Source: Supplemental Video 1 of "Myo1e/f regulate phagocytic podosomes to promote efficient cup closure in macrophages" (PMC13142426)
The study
The authors compare wild-type RAW 264.7 mouse macrophages with cells lacking the myosins Myo1e and Myo1f as they meet antibody-coated targets, and follow F-actin and the shape of the target.

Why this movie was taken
It is part of the basic description of wild-type cells. A live RAW 264.7 macrophage expresses mEmerald-Lifeact, which labels F-actin. The targets are soft acrylamide-co-acrylic acid beads (about 8.8 µm, about 1 kPa), labelled with Alexa 647-cadaverine and coated with IgG. Imaging is 3D lattice light-sheet, one volume every 6.24 s; the clock reads min:s, 00:00 to 04:40. Three panels show the same scene: left, actin as a blue surface with the beads; middle, beads alone; right, actin alone as a maximum intensity projection (magenta to white, white brightest). Bead colour is local surface curvature, -0.3 to 0.3 steradians: purple is convex, orange is indented. The scale bar is probably 10 µm, as in the matching figure.

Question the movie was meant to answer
How is F-actin arranged over time where the macrophage touches the beads, and does the bead surface change shape there?

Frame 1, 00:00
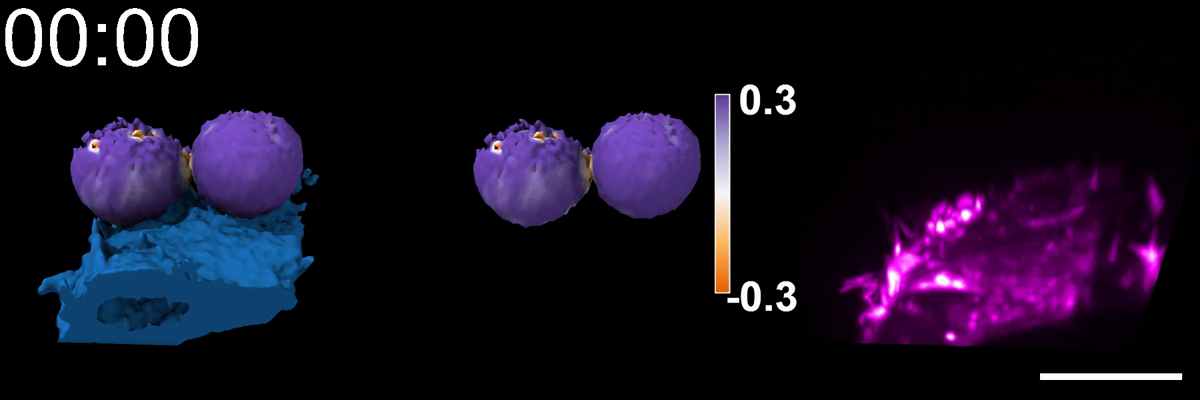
The macrophage is at an early stage of capturing two soft, IgG-coated beads, which rest on its upper surface and are not yet enclosed. In phagocytosis generally, Fcγ receptors bind the IgG and signal through Syk, PI3K and Rho-family GTPases to Arp2/3-driven actin assembly. This pushes the membrane around the target as a cup. Other work on soft targets describes discrete actin "teeth" within the cup that press into the target, while class I myosins link membrane to actin. Because a bead of about 1 kPa yields to cellular forces, its surface can report where the cell pushes or squeezes.

Lifeact already shows a tight cluster of F-actin puncta where the base of the left-hand bead should lie, so receptor signalling there has probably begun to organise actin. Under its neighbour there is only a faint arc, perhaps a younger or weaker contact. Strong F-actin also fills ruffles or spikes at the cell margins, which need not be related to the beads.

Both beads are still mostly convex, with no clear indentation on the sides visible here. The concave spots on top of the left-hand bead lie away from the cell, and the one between the beads is at their junction, so surface reconstruction may explain both. The contact faces are largely hidden.

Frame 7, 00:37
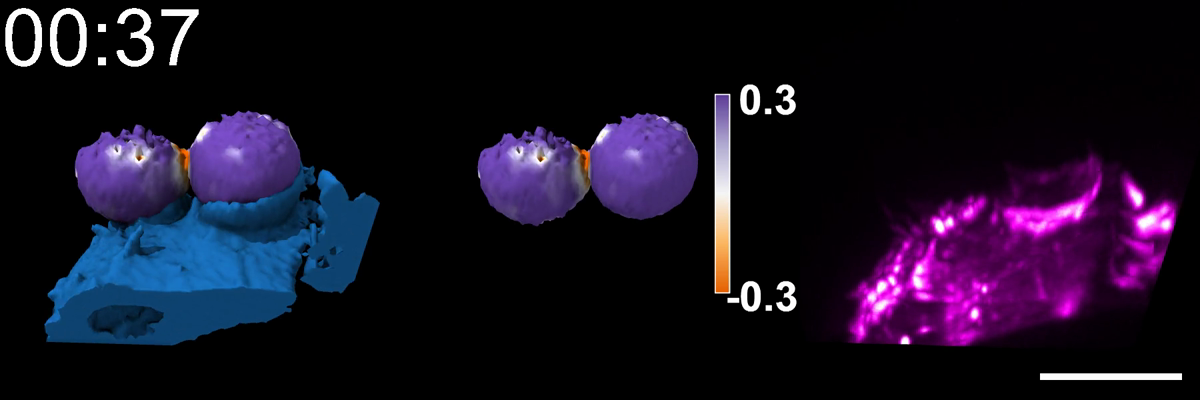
The macrophage is now building a phagocytic cup under the right-hand bead. The faint Lifeact arc there brightens steadily into a continuous curved band, which thickens most after about 00:24, while actin-rich membrane emerges as a collar around the bead's base. This supports a younger contact now maturing, probably as more Fcγ receptors engage IgG and drive Arp2/3-dependent assembly. A faint actin veil already reached up this bead's side at 00:00, so the gain is mainly in actin density, with only a modest rise of the rim. The band's uneven texture could be early teeth or overlapping parts of the cup in projection.

The left-hand bead keeps its row of puncta without a comparable cup, so the two contacts progress independently within one cell.

Neither bead shows a lasting indentation beside the actin: the spots on their tops come and go, and the contact faces remain largely hidden.

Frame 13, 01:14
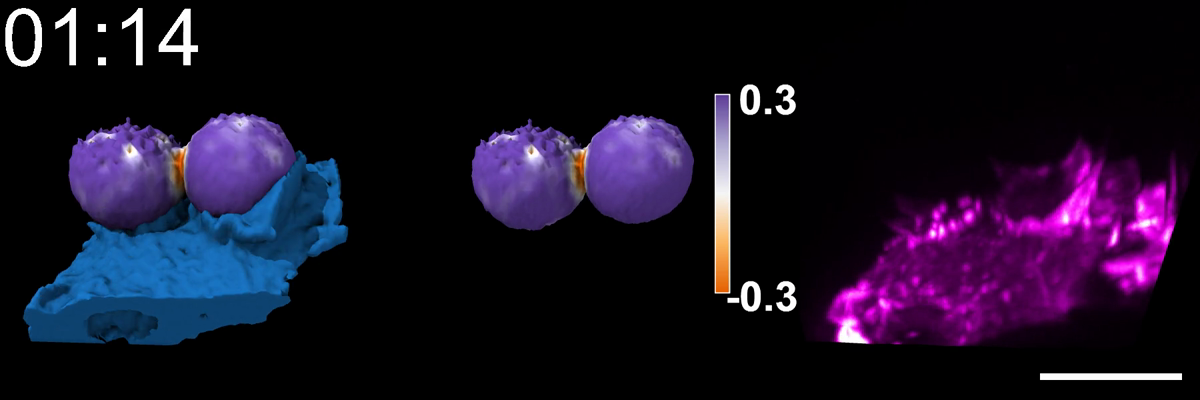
The macrophage begins to withdraw its first cup from the near side of the right-hand bead, so the cup becomes lopsided. The near collar peaks around 00:43, covering about 1.6 µm of the bead's visible side, then falls back to roughly 0.8 µm by 01:14. The continuous Lifeact band holds until about 00:49, then thins and breaks up on the side toward the other bead, while F-actin gathers in folded sheets on the outer flank. The tallest sheet gains roughly 1 µm, mostly by 00:56, and then mainly broadens. Probably Arp2/3-driven assembly now favours that flank while filaments turn over elsewhere. Cups often lose actin at the base as the rim advances, but here the lip itself retreats.

Around 01:02 a short actin-rich fold juts away from the bead, and it has faded by 01:14. This suggests that some of the earlier collar was loosely attached ruffle, so calling it steady cup maturation was too simple.

The left-hand bead's contact keeps its discrete puncta, which shift slightly but build no tall cup. Neither bead shows a lasting dent beside the actin, so any pushing is either too weak to register or on hidden faces.

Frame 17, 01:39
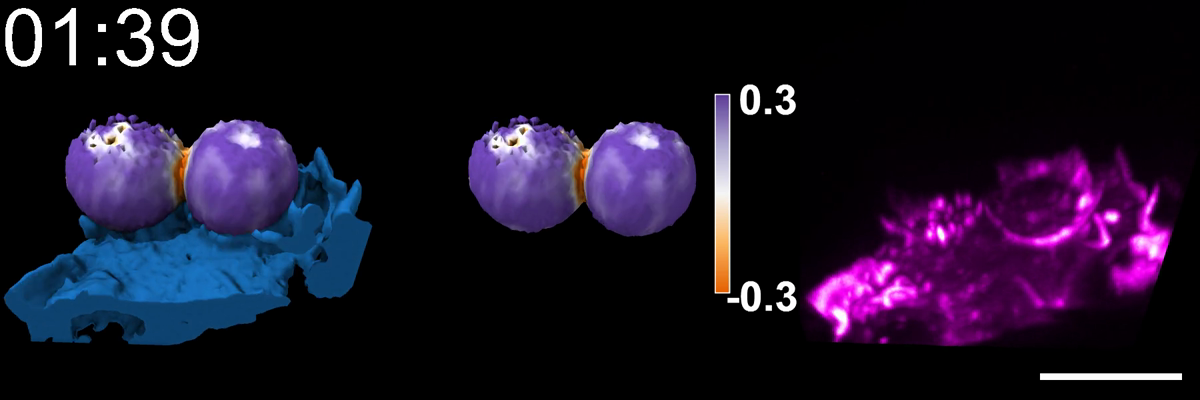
The macrophage abandons its first collar around the right-hand bead while keeping an actin contact beneath it. By 01:27–01:33 the near collar no longer overlaps the bead's visible side, and that side stays exposed at 01:39. A thin Lifeact arc nevertheless sharpens under the bead from about 01:27, and patchy signal follows its sides upward. The outer sheet narrows, then breaks into separate projections by 01:39, so the earlier bias toward that flank was transient. Probably bound Fcγ receptors sustain assembly at the contact while poorly attached lip and ruffle actin disassembles. The bead also settles about 0.5–0.9 µm relative to its neighbour; being drawn in, tilting of the pair or movement toward the viewer could each contribute.

Under the left-hand bead, several puncta persist and now form a looser, ring-like cluster with dim gaps. Their stability is consistent with teeth-like adhesion sites, though projection hides whether they press inward.

At the far margin below this bead, an actin-rich lamella advances about 1.5 µm, fastest around 01:21–01:27, probably as ordinary Arp2/3-driven protrusion. The cell thus runs exploratory and contact-bound actin together.

Neither bead shows a lasting dent beside the actin; the flickering spots on top remain remote from it.

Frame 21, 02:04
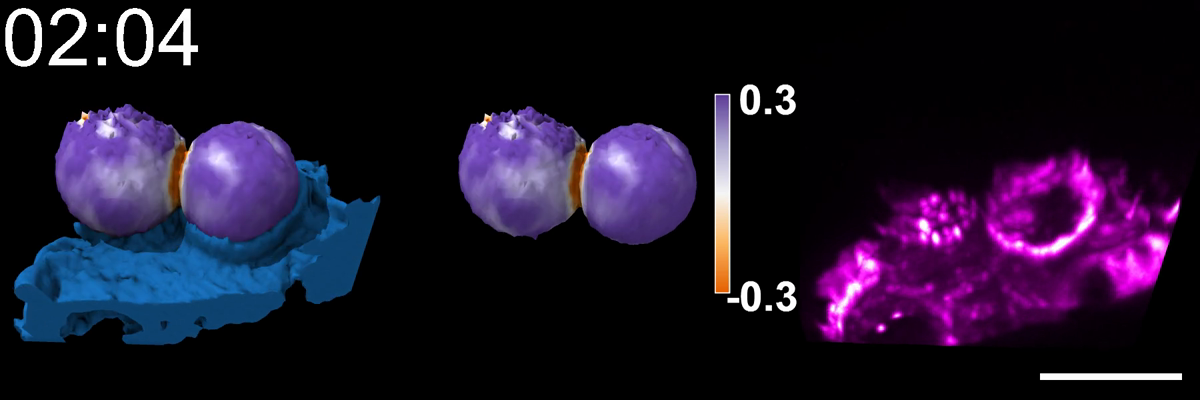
The macrophage now builds a second, more continuous cup around the right-hand bead. The thin Lifeact arc holds until about 01:52, then thickens up both sides into a nearly complete ring by 02:04. A smooth low collar re-forms against the bead's base, which had been left bare, so the withdrawal of the first collar did not end the attempt. Probably receptor-driven Arp2/3 assembly is densifying actin around the contact; the rim gains little height, covering only about 0.2 µm of the visible side. The bead's settling continues for about another 0.5 µm but stops by 01:52–01:58. It could reflect being drawn in, though the bead pair tilts too.

On the outer flank, the flat-faced slab is actin-rich membrane cut off by the edge of the imaged volume rather than a wall built by the cell, so its true extent is unknown.

Under the left-hand bead, discrete puncta persist, and new ones fill the ring's dim centre, mainly by 02:04. This persistence strengthens the teeth-like interpretation, and the two contacts still differ in architecture.

The far-margin lamella, expanding earlier, draws back about 1 µm by 01:52 and its actin narrows to an edge band.

Pale patches on the left-hand bead suggest at most mild flattening; neither visible surface shows a lasting actin-associated dent.

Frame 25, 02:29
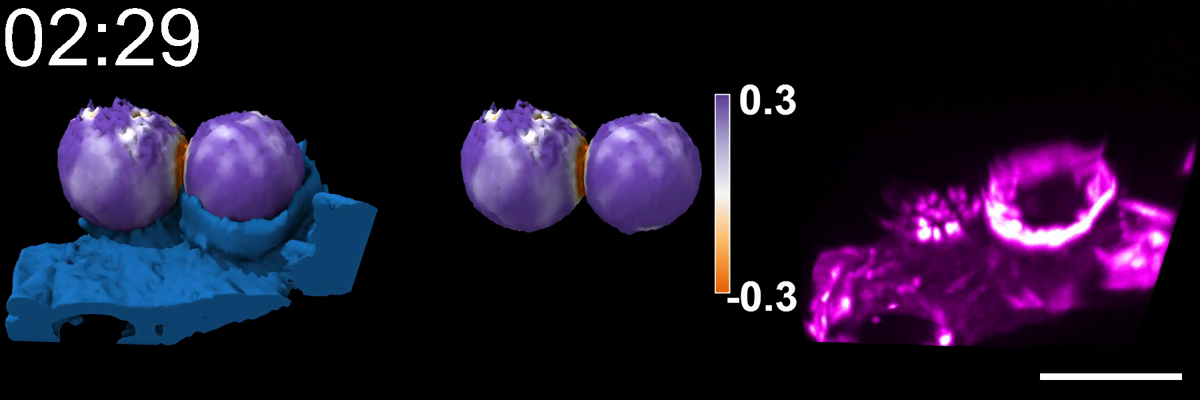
The macrophage now commits strongly to the right-hand bead: the Lifeact ring thickens into a dense, nearly continuous belt, most sharply from 02:11 to 02:17, and keeps gaining to 02:29. The near-side collar climbs roughly 0.5 µm up the bead, so the rim is now advancing as well as gaining actin density. Probably receptor-driven Arp2/3 assembly outpaces filament turnover at the cup edge. Small lumps along the belt's inner edge could be teeth, or overlapping actin in projection. Loose actin just outside the cup mostly clears, leaving the cup more distinct.

This bead rises about 0.8 µm together with the cup, so the earlier settling was not lasting inward pull.

The left-hand contact also gains actin, on a smaller scale: the puncta along its near side brighten and partly merge into a few larger spots, while fainter puncta and short streaks remain behind them. It builds no belt. At the far margin the actin edge band disperses further, although the margin itself creeps forward by about 0.5 µm.

A concave spot on the right-hand bead's top around 02:11–02:17 disappears and lies away from the belt. The visible surfaces still show no lasting dent, despite much more actin.

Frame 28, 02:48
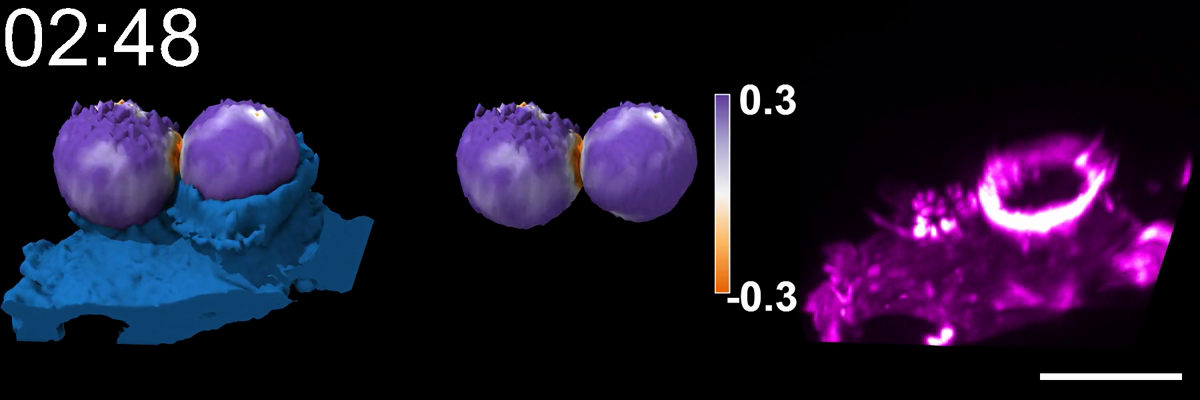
The macrophage now advances the near lip of the right-hand cup, making enclosure more lopsided. After little change to 02:36, the dense Lifeact belt moves about 1 µm upward by 02:48 while the ring's far edge barely shifts, so its opening narrows in this view. The bead also rises about 0.8 µm, but the collar goes from covering about 0.7 to 1.6 µm of its near side, mostly after 02:42, so the lip gains on the bead. Arp2/3-driven assembly probably leads here. Upward pushing or squeezing by the belt could lift the bead, though tilting of cup and bead remains possible.

Ragged folds and short actin spikes appear below and beside the cup, probably as membrane is remodelled around the advancing lip. The actin-rich patch at the edge of the imaged volume draws away from the bead.

The left-hand contact retains its puncta, brightest along its near side, supporting persistent adhesion-like sites.

A concavity on the right-hand bead's top grows to 02:42, then shrinks, far from the belt. Visible bead surface bordering the belt stays convex; any deformation beneath it remains hidden.

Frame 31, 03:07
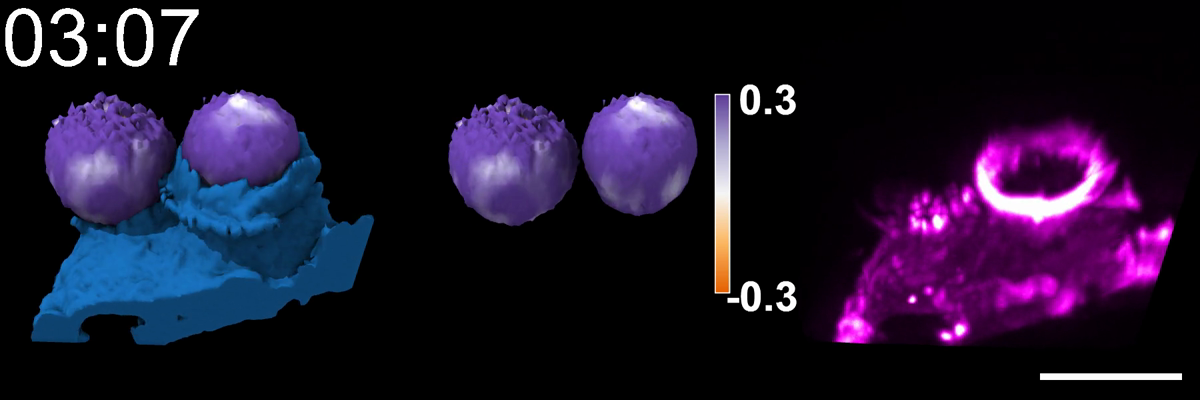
The macrophage keeps advancing the right-hand lip while pulling in its own flank below the other bead. The dense Lifeact belt climbs roughly 0.8–1.1 µm and the bead only about 0.5–0.6 µm, so the near collar goes from covering about 1.6 to 2.5 µm of the bead's side. Part of the movement is therefore the whole cup lifting, perhaps as the cell body beneath stretches or pushes, and part is real lip extension. A spiky second tier persists below the collar, probably membrane left behind the lip.

From 03:00, this bead shows pale patches low on its sides, near belt level, clearest at 03:07. This is the first hint of flattening beside the actin, perhaps from squeezing, though it is not indentation and could be reconstruction noise.

The beads separate by 03:07 and the concavity between them vanishes, confirming that it came from their junction.

The ruffled flank withdraws about 2 µm, and F-actin condenses at its corner; myosin II contraction is plausible. Nearby, two small actin foci persist. The left-hand rosette endures, with its brightest puncta somewhat weaker.

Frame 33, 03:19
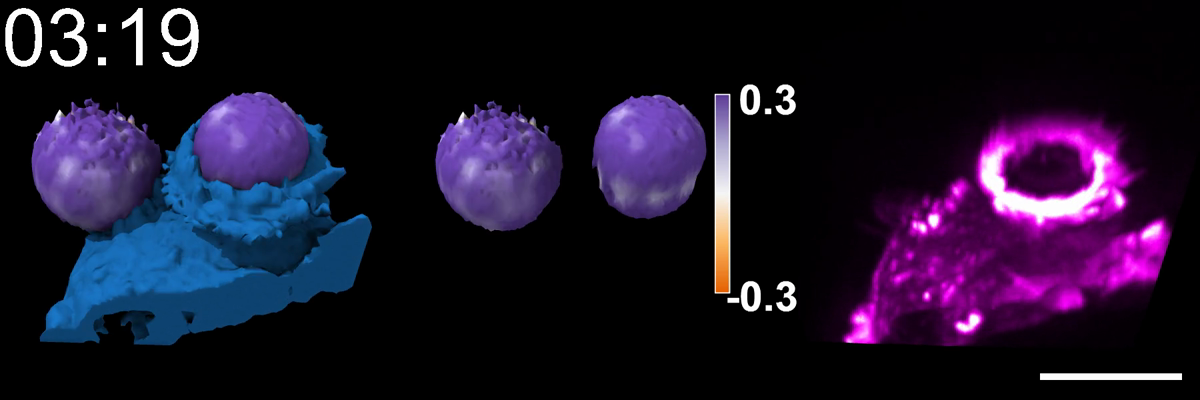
The macrophage now appears to squeeze the right-hand bead where the cup grips it. By 03:13 the low pale patches have spread into a patchy band across the visible side, just below the lip and roughly level with the dense Lifeact belt, and they persist to 03:19 without yet deepening. A slight shoulder appears in the bead's outline there. This persistence makes noise a poorer explanation for the earlier patches. The surface is mostly flattened rather than concave, fitting ring-like constriction or many small pushes. In the same kind of bead and cell line, constriction depends on Arp2/3 and on myosin II (PMC8585483); neither is tested here.

The belt thickens on its weaker far and lateral parts and becomes lumpy and spiky, which could include teeth or overlapping folds. The collar climbs about 1–2 µm along the flanks, while the near lip pauses or slips back slightly, so enclosure becomes more even. The bead no longer rises.

The gap between the beads widens by about 1.6 µm, as the left-hand bead moves about 1 µm away and the right-hand one shifts the other way. The left-hand rosette thins to fewer bright puncta, suggesting this contact is weakening or reorienting, without a dent matching the puncta.

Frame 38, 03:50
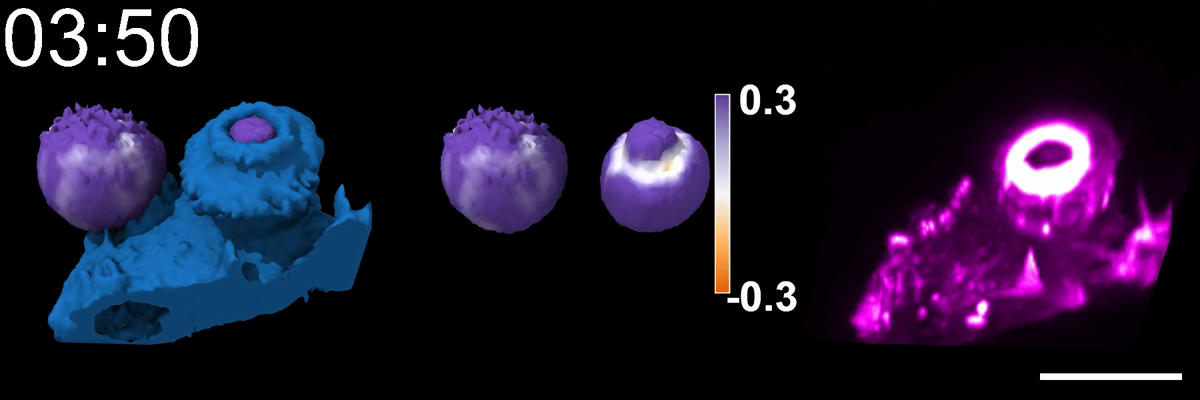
The macrophage is now engulfing the right-hand bead by driving a contracting F-actin ring over its top, squeezing it visibly. The flattened band becomes a full waist by 03:32, and by 03:44 the bead has lengthened from about 8.7 to 9.3 µm while narrowing. At 03:44 the groove is locally concave beneath the belt, the first clear actin-associated indentation. By 03:50 belt and groove have climbed together, leaving a small knob exposed. The opening shrinks from about 6 to 3 µm, fastest after 03:38, while Lifeact thickens and brightens.

Bead surface behind the ring turns convex again and the lower cup wall holds less actin, so force is concentrated at the moving rim and the gel recovers elastically. Arp2/3 assembly probably advances the lip, perhaps with myosin II aiding constriction. The belt looks nearly continuous, though its saturated signal could hide teeth.

The decisive step is abrupt: between 03:44 and 03:50 the lobe above the ring collapses to the knob and the bead shortens to about 8.1 µm. Its top falls about 1.6 µm but its base only 0.4 µm, so most of this is stored elastic shape relaxing as the ring passes the widest part, with a smaller inward shift of the whole bead. A transient concavity at its top lay away from the actin. The left-hand contact keeps only scattered puncta. The cup remains open.

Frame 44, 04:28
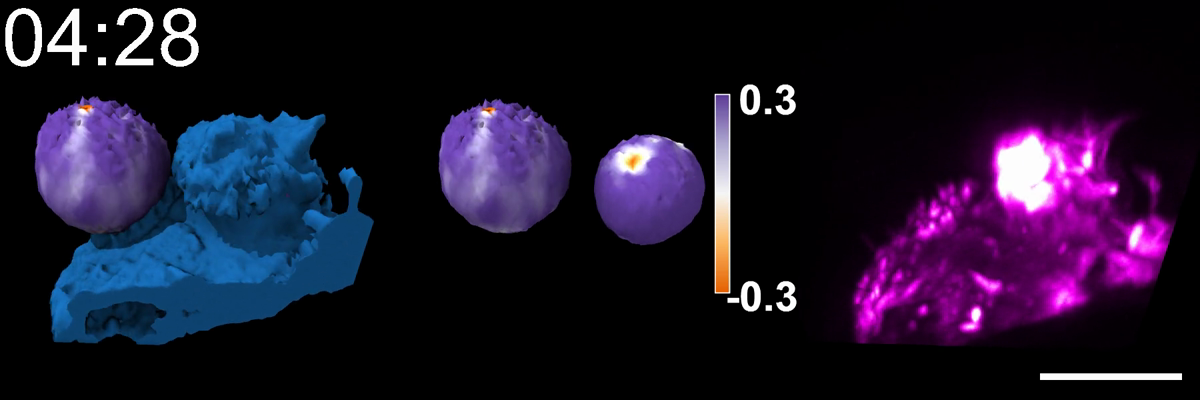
The macrophage now closes the right-hand cup over its bead. The F-actin ring narrows to a slit by 04:03 and fills in as a dense plug by 04:09, as the exposed bead knob shrinks and vanishes. Probably Arp2/3-driven assembly, perhaps with contractility, closes the lip like a purse string. Lifeact cannot show whether the membrane has sealed.

The bead's groove becomes a ring of concave spots, then one pit beneath the plug, largest around 04:15. This is the strongest actin-associated indentation so far, suggesting that converging actin presses inward at closure. The bead also sinks roughly 0.8 µm. From 04:15 the plug shrinks from about 5 to 3.5 µm and becomes lobed while the pit recovers, so force is probably easing as actin disassembles. Meanwhile, spiky actin folds grow on the outer flank, and the lower cup wall stays actin-poor.

The left-hand contact regains a fuller cluster of puncta, so its earlier thinning was not progressive loss; its bead remains unengulfed.

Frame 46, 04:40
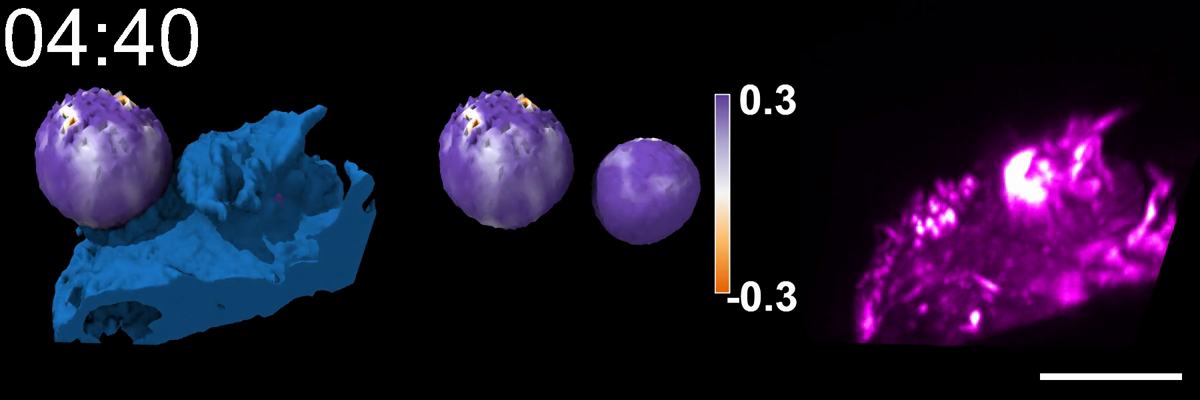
The macrophage is now taking apart the F-actin plug over the engulfed bead, and the soft bead springs back. The plug opens from its outer-flank side, from a filled mass at 04:28 to a notched one at 04:34 and a crescent on the side toward the other bead by 04:40. The pit shrinks toward that same side at 04:34 and is gone by 04:40, leaving only faint pale patches. Bead rotation could hide part of it, but the matching timing and direction support the idea that the plug's actin was pressing inward. Filament severing, probably by cofilin, and reduced Arp2/3 activity may drive this. Lifeact still cannot show whether the membrane has sealed.

Spiky folds beneath the former lip merge or retract while the tall outer-flank projection persists. A ruffle at the cell margin collapses, then re-extends by 04:40, so protrusion continues elsewhere.

Under the left-hand bead, puncta brighten and stay discrete without building a belt; this bead remains unengulfed, with no dent visible beside them.

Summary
Macrophages engulf IgG-coated targets by coupling Fcγ receptor signalling to local actin assembly, known from other work to be largely Arp2/3-driven. Here one cell handles two soft beads differently. At 00:00 it has F-actin puncta under the left-hand bead and only a faint arc under the right-hand one. The first right-hand cup fails: its near collar covers about 1.6 µm of the bead by 00:43, then withdraws from the visible side by about 01:30, although an actin arc stays beneath. A second cup forms from about 01:58, becomes a dense belt by 02:29, and by 02:48 its near lip is advancing. The beads separate by 03:07. A flattened band appears at the belt by 03:13, then a waist by 03:32 that travels with the ring as it sweeps over the bead, and the opening fills with actin by 04:09. A pit beneath this plug peaks near 04:15 and is gone by 04:40, as the plug disassembles to a crescent. The left-hand bead keeps puncta throughout, fewest around 03:32, and is never engulfed.

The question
The movie answers this partly. F-actin takes two forms: discrete puncta under the left-hand bead (00:00, 02:48, 04:40), and a belt around the right-hand bead (02:29–03:19) that constricts into a plug (03:50–04:09). The right-hand bead clearly changes shape at the belt: flattened at 03:13, locally indented at 03:44, pitted around 04:15, then rounded again by 04:40. The match in place and timing supports actin-associated squeezing, though no force or molecule was tested. Earlier work on the same kind of bead likewise found indentations that travel with the rim until closure, and reduced constriction when Arp2/3 or myosin II is inhibited (PMC8585483). The movie does not show whether the puncta or lumps within the belt are teeth that indent the bead, because the basal faces are hidden and the belt is saturated. It covers one cell, part of which lies outside the imaged volume; another wild-type movie from the same study shows the same belt, waist and pitted plug.

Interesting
1. The cup advances evenly and closes only after the beads separate (02:48–03:19). The bead junction may have blocked the lip, and may have contributed to the failed first collar, or the rising cup may have pried the pair apart. Confidence is low, from one event. Compare closure times for single, touching and chemically linked beads.

2. One cell keeps a persistent punctate rosette on one bead while engulfing its neighbour. The rosette could be a stalled, podosome-like contact, perhaps limited by IgG density, geometry or competition for actin and membrane. It thins while the neighbour's ring constricts and brightens again as the plug disassembles, which would fit competition but also bead tilt. The difference is clear, its cause unknown. Measure IgG per bead, image podosome markers such as vinculin, and follow the second bead for longer.

3. The plug disassembles from one side, and the pit shrinks toward the remaining actin. Local actin may keep pressing until it is removed, perhaps after membrane sealing. Confidence is moderate for the link, since bead rotation could contribute, and low for sealing. Myosin II inhibition makes cups accumulate beyond 90% engulfment without closing (PMC8585483), so contractility is a candidate here. Combine a membrane label or dye-exclusion assay with traction reconstruction, and inhibit Arp2/3 or myosin II acutely at closure.

